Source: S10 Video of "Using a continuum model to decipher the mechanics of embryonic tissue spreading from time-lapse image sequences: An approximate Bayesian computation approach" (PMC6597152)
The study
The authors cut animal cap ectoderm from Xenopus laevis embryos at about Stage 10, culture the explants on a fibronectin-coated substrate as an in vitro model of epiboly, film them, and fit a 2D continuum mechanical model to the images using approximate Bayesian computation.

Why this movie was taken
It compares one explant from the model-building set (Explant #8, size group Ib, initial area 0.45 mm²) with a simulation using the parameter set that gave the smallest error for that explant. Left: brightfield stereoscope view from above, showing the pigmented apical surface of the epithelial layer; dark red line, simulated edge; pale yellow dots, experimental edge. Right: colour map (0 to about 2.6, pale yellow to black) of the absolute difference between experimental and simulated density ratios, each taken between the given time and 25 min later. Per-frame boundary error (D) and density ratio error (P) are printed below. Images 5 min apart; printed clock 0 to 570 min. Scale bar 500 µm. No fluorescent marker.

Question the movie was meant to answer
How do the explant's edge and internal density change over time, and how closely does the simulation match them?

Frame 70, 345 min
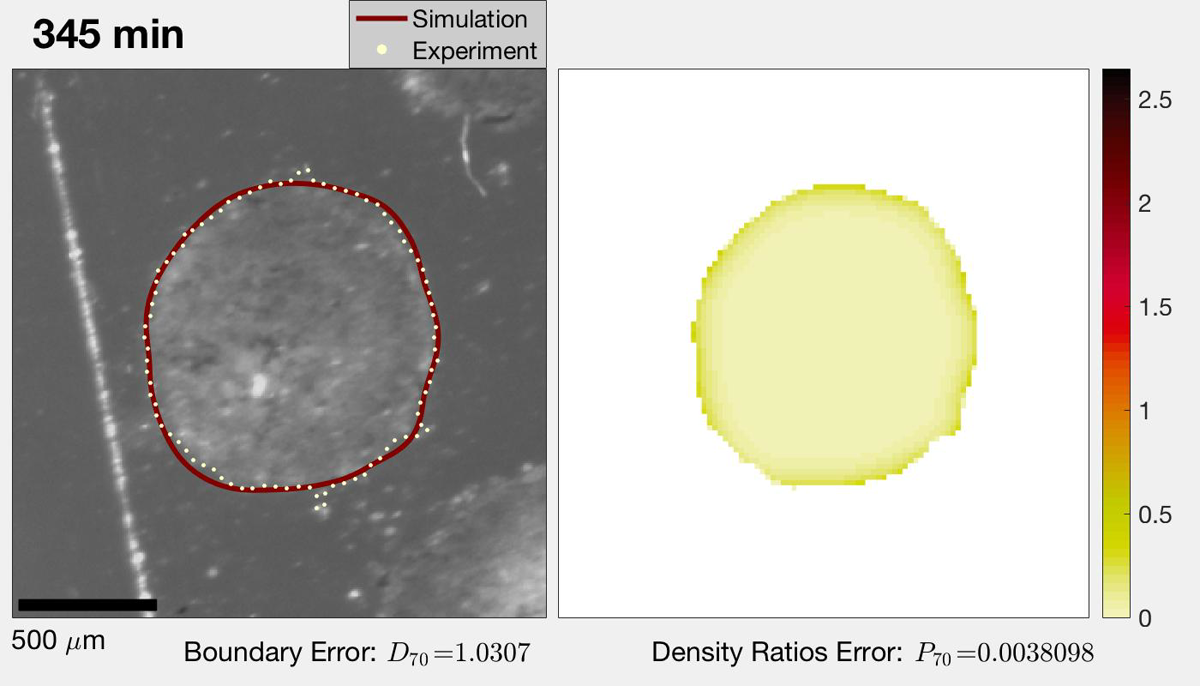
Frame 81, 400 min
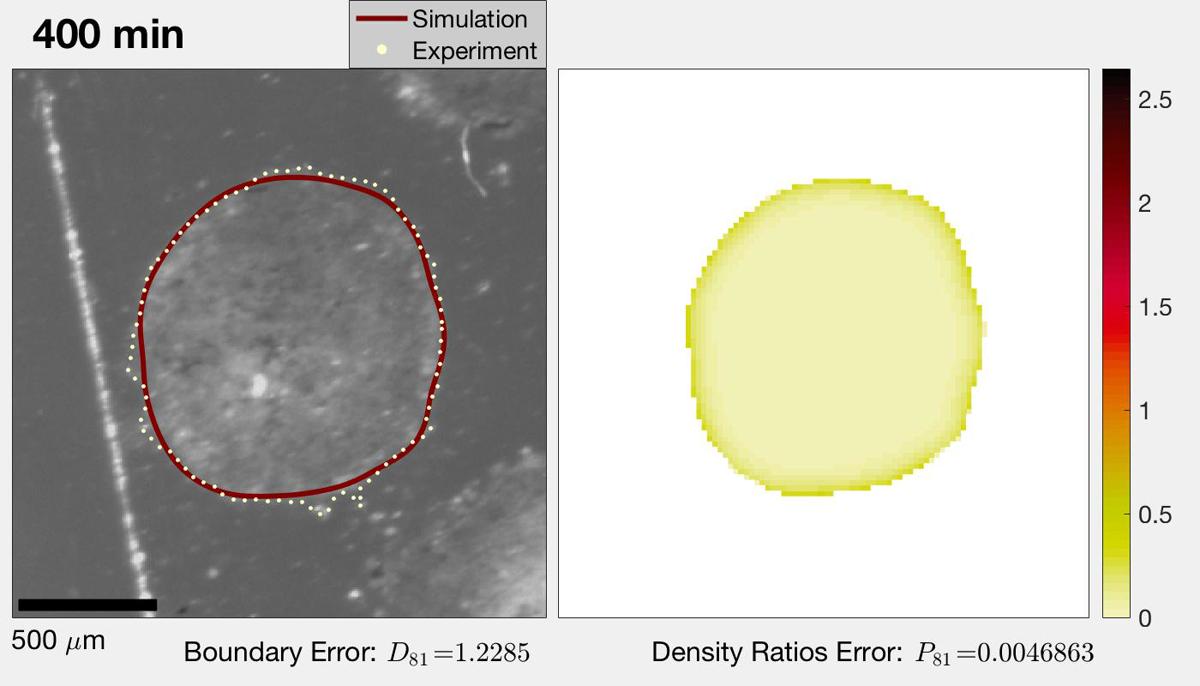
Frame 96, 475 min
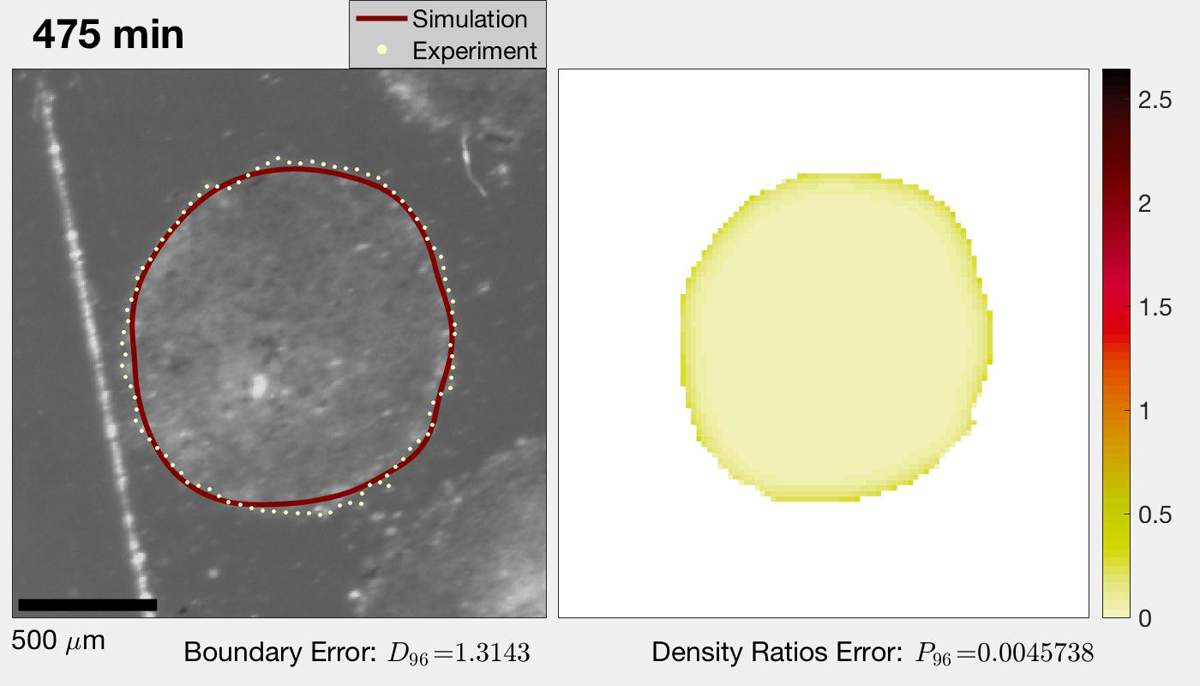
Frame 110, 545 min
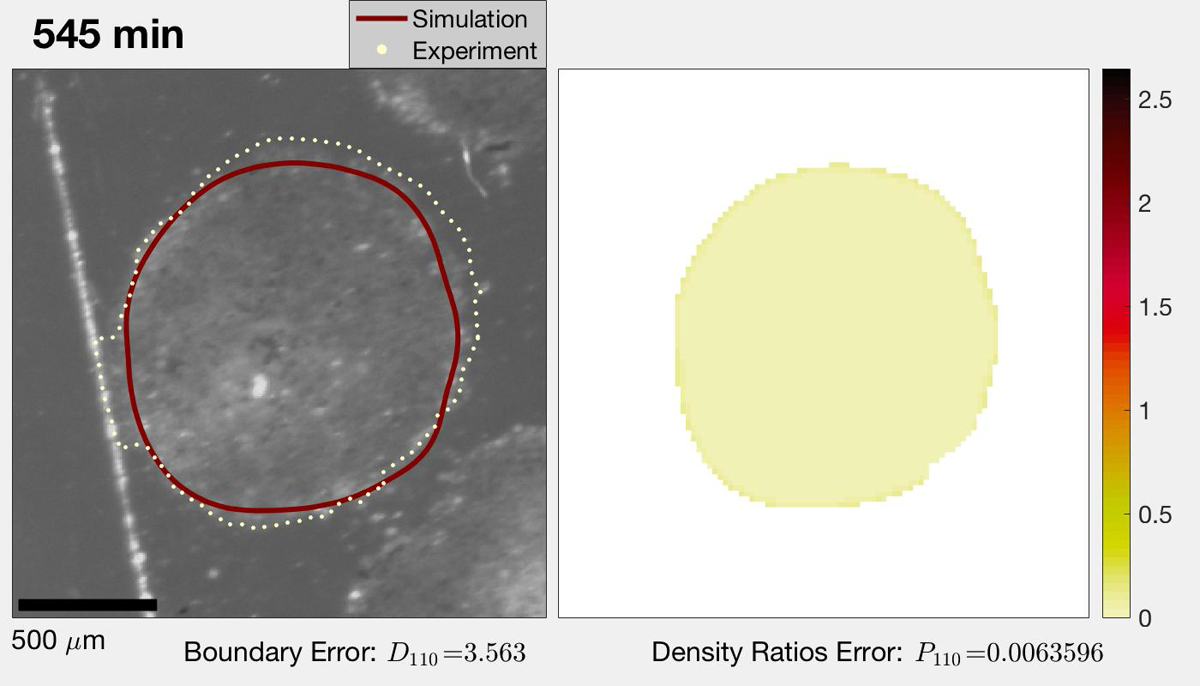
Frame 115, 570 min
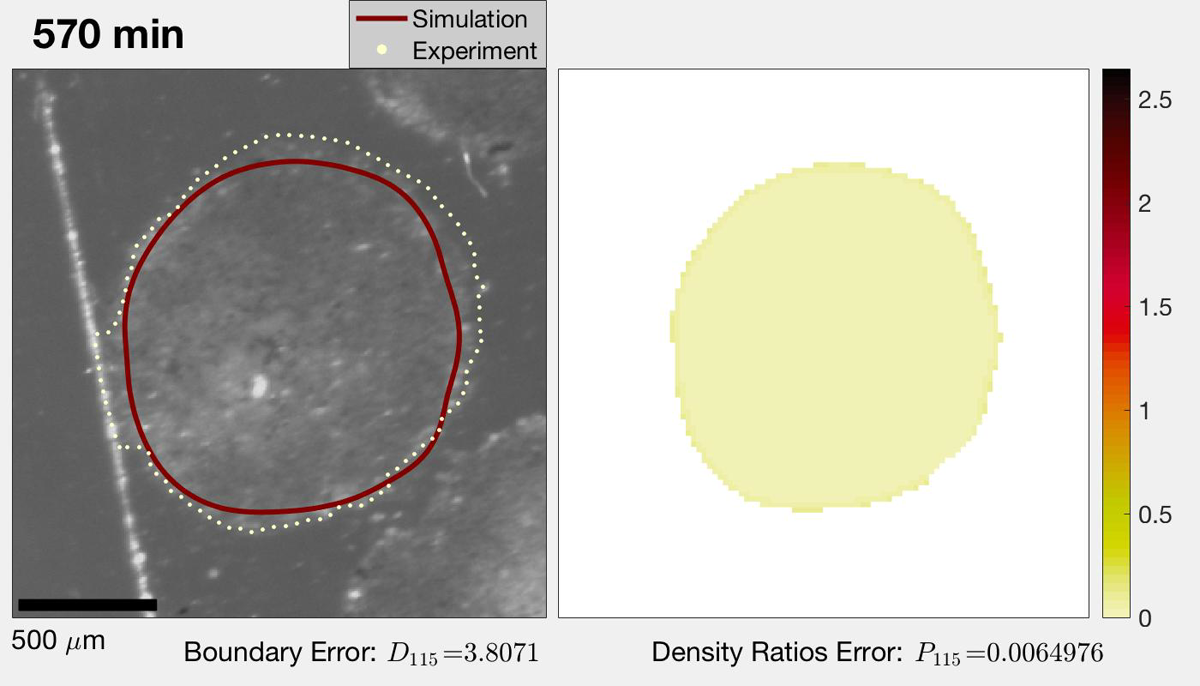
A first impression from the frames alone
A two-tier margin: a thin, smooth skirt spreads beyond the thicker pigmented tissue. Seen: by 545-570 min a strip brighter than bare substrate but paler and less mottled than the main sheet fills the space between simulated edge and trace. The trace jumps onto it in one step (530-535 min), but a faint band was already there, so it formed gradually. Inference: it could be flattened epithelial margin cells, large lamellipodia, or unpigmented deep cells crawling out from under the epithelium. These mean different things: either the epithelium leads, or deep cells tow it. A single-layer 2D continuum cannot represent two layers that spread by different amounts.

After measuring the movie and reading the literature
Pale rim is tissue outgrowing the model line
Late in the film the frog tissue spreads past the model's predicted outline, but a dimmer and smoother strip is measured in only 2 of 13 usable sectors, where the traced outline also overshoots the tissue, so two separate layers are not shown.

Frog ectoderm on fibronectin spreads as two tissues together, pigmented epithelium above and deep mesenchyme below. The first reader saw a thin, smooth skirt emerge late beyond the thicker sheet and asked which layer leads. No layer marker or cross-section exists here, so that question cannot be tested.

Something real is there. By 570 min tissue 7-12.5 grey levels brighter than substrate lies outside the simulated edge in five of five sectors from right to top. It builds up gradually: the visible edge is 1-13 px ahead of the model at 445 min and 13-24 px at 565 min. Edge acceleration and a slightly slower model both contribute. The reader was right that the sudden jump belongs to the trace: its area rises 5.5% between 530 and 535 min without a step in the image.

The two-tier description mostly fails. The red line is model output. Across it the strip is dimmer in 5, equal in 4 and brighter in 4 of 13 usable 10° bins; it is both dimmer and smoother in 2, adjacent bins at 30-50°. There the trace overshoots the visible edge by about 40 µm at 550 min, the paper's stated error limit, so the sampled zone includes bare substrate. The outer fringe widened by 5 px or more in 2 of 10 bins, one of them unreliable.

Texture speeds generally rise toward the rim and the edge speed fits that trend, with few patches, some intervals out of order, and none tracked inside the strip. This allows a single stretching sheet and does not exclude a second layer.

Other explants give mixed support. Tissue passes the model late in 4 of 4 opened overlay movies by eye. The dimmer-and-smoother strip appears in 0 of 33, 0 of 2, 1 of 7 and 0 of 1 bins of S9, S11, S12 and S3. Yet S12's strip is dimmer in 5 of 7 bins and S9's is lighter in 23 of 33, so some optical difference at margins is real.

I conclude that most of the strip is the margin of a continuous sheet outgrowing the model; a local thin margin at upper right stays open. The source paper plots the excess in S3B Fig, draws a bevelled margin with deep cells in Fig 1B, and states the one-layer limitation. Fig 2D and Fig 4 show the same late excess in other explants. PMC4865533 describes deep-cell intercalation with flattening superficial cells. What is new is small: one local strip in one explant, partly confounded by tracing.

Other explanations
A. A thin margin of flattened, deep or intercalated cells at upper right: not excluded, about 20%. For: 30-50° bins, widened fringe at 30°, S12; bevelled margins in Fig 1B and Fig 2B. Against: 11 of 13 bins in this movie lack it; the trace overshoots in the same place; layers cannot be told from above.
B. Giant lamellipodia: under 5%. The strip is up to about 20-25 px (70-90 µm), wider than the about 20 µm cells implied by the paper, and contains specks. Not tested with a marker.
C. Only halo, blur or compression: about 5%. The strip grows with time; texture exceeds 1.5 times substrate in 10 of 13 bins. Overlay residue and edge irregularity could inflate that texture.
D. Biological burst at 530-535 min: rejected; the trace steps, the image does not.
E. Streak on the substrate before tissue arrived: rejected for the strip as a whole; kymographs show bare substrate at those radii earlier apart from fixed debris lines.

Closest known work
Nearest opened: PMC6597152, the source itself. Same: this explant, tissue outside the model at 9.5 h, bevelled margin drawn, one-layer limitation stated. Left as new: only the local dim, smooth strip at 30-50° and the one-frame trace step, the second a tracing matter.
PMC4865533 (opened, matched passages): Xenopus epiboly; deep cells intercalate radially, superficial cells go from cuboidal to squamous, deep cells do not enter the superficial layer. Differs: the passages do not describe the free margin of a spreading explant.
PMC6994656 (opened, matched passages): deep Xenopus ectoderm in aggregates becomes epithelial at exposed surfaces within hours. Differs: no spreading on fibronectin in the passages read.
PMC5691206 (abstract only): a monolayer expands around a cell aggregate on an adhesive substrate; other system.
PMC9490332 (abstract only): distinct edge cells in chick epiboly; other species.

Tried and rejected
Repeated or spliced frame at the trace step: none. First edge measure followed the overlay dots; replaced with a 5-px exclusion. Filled-contour model area failed in some frames; angular radii used. Wide 20° sectors hid the smooth bins at 30-50°; the 10° count corrected my earlier statement that the strip is nowhere smoother. My earlier use of S9 pigment as clear support is weakened: dark patches are seen by eye, but the strip is lighter in 23 of 33 bins. Quantitative S1 profiles were not completed.

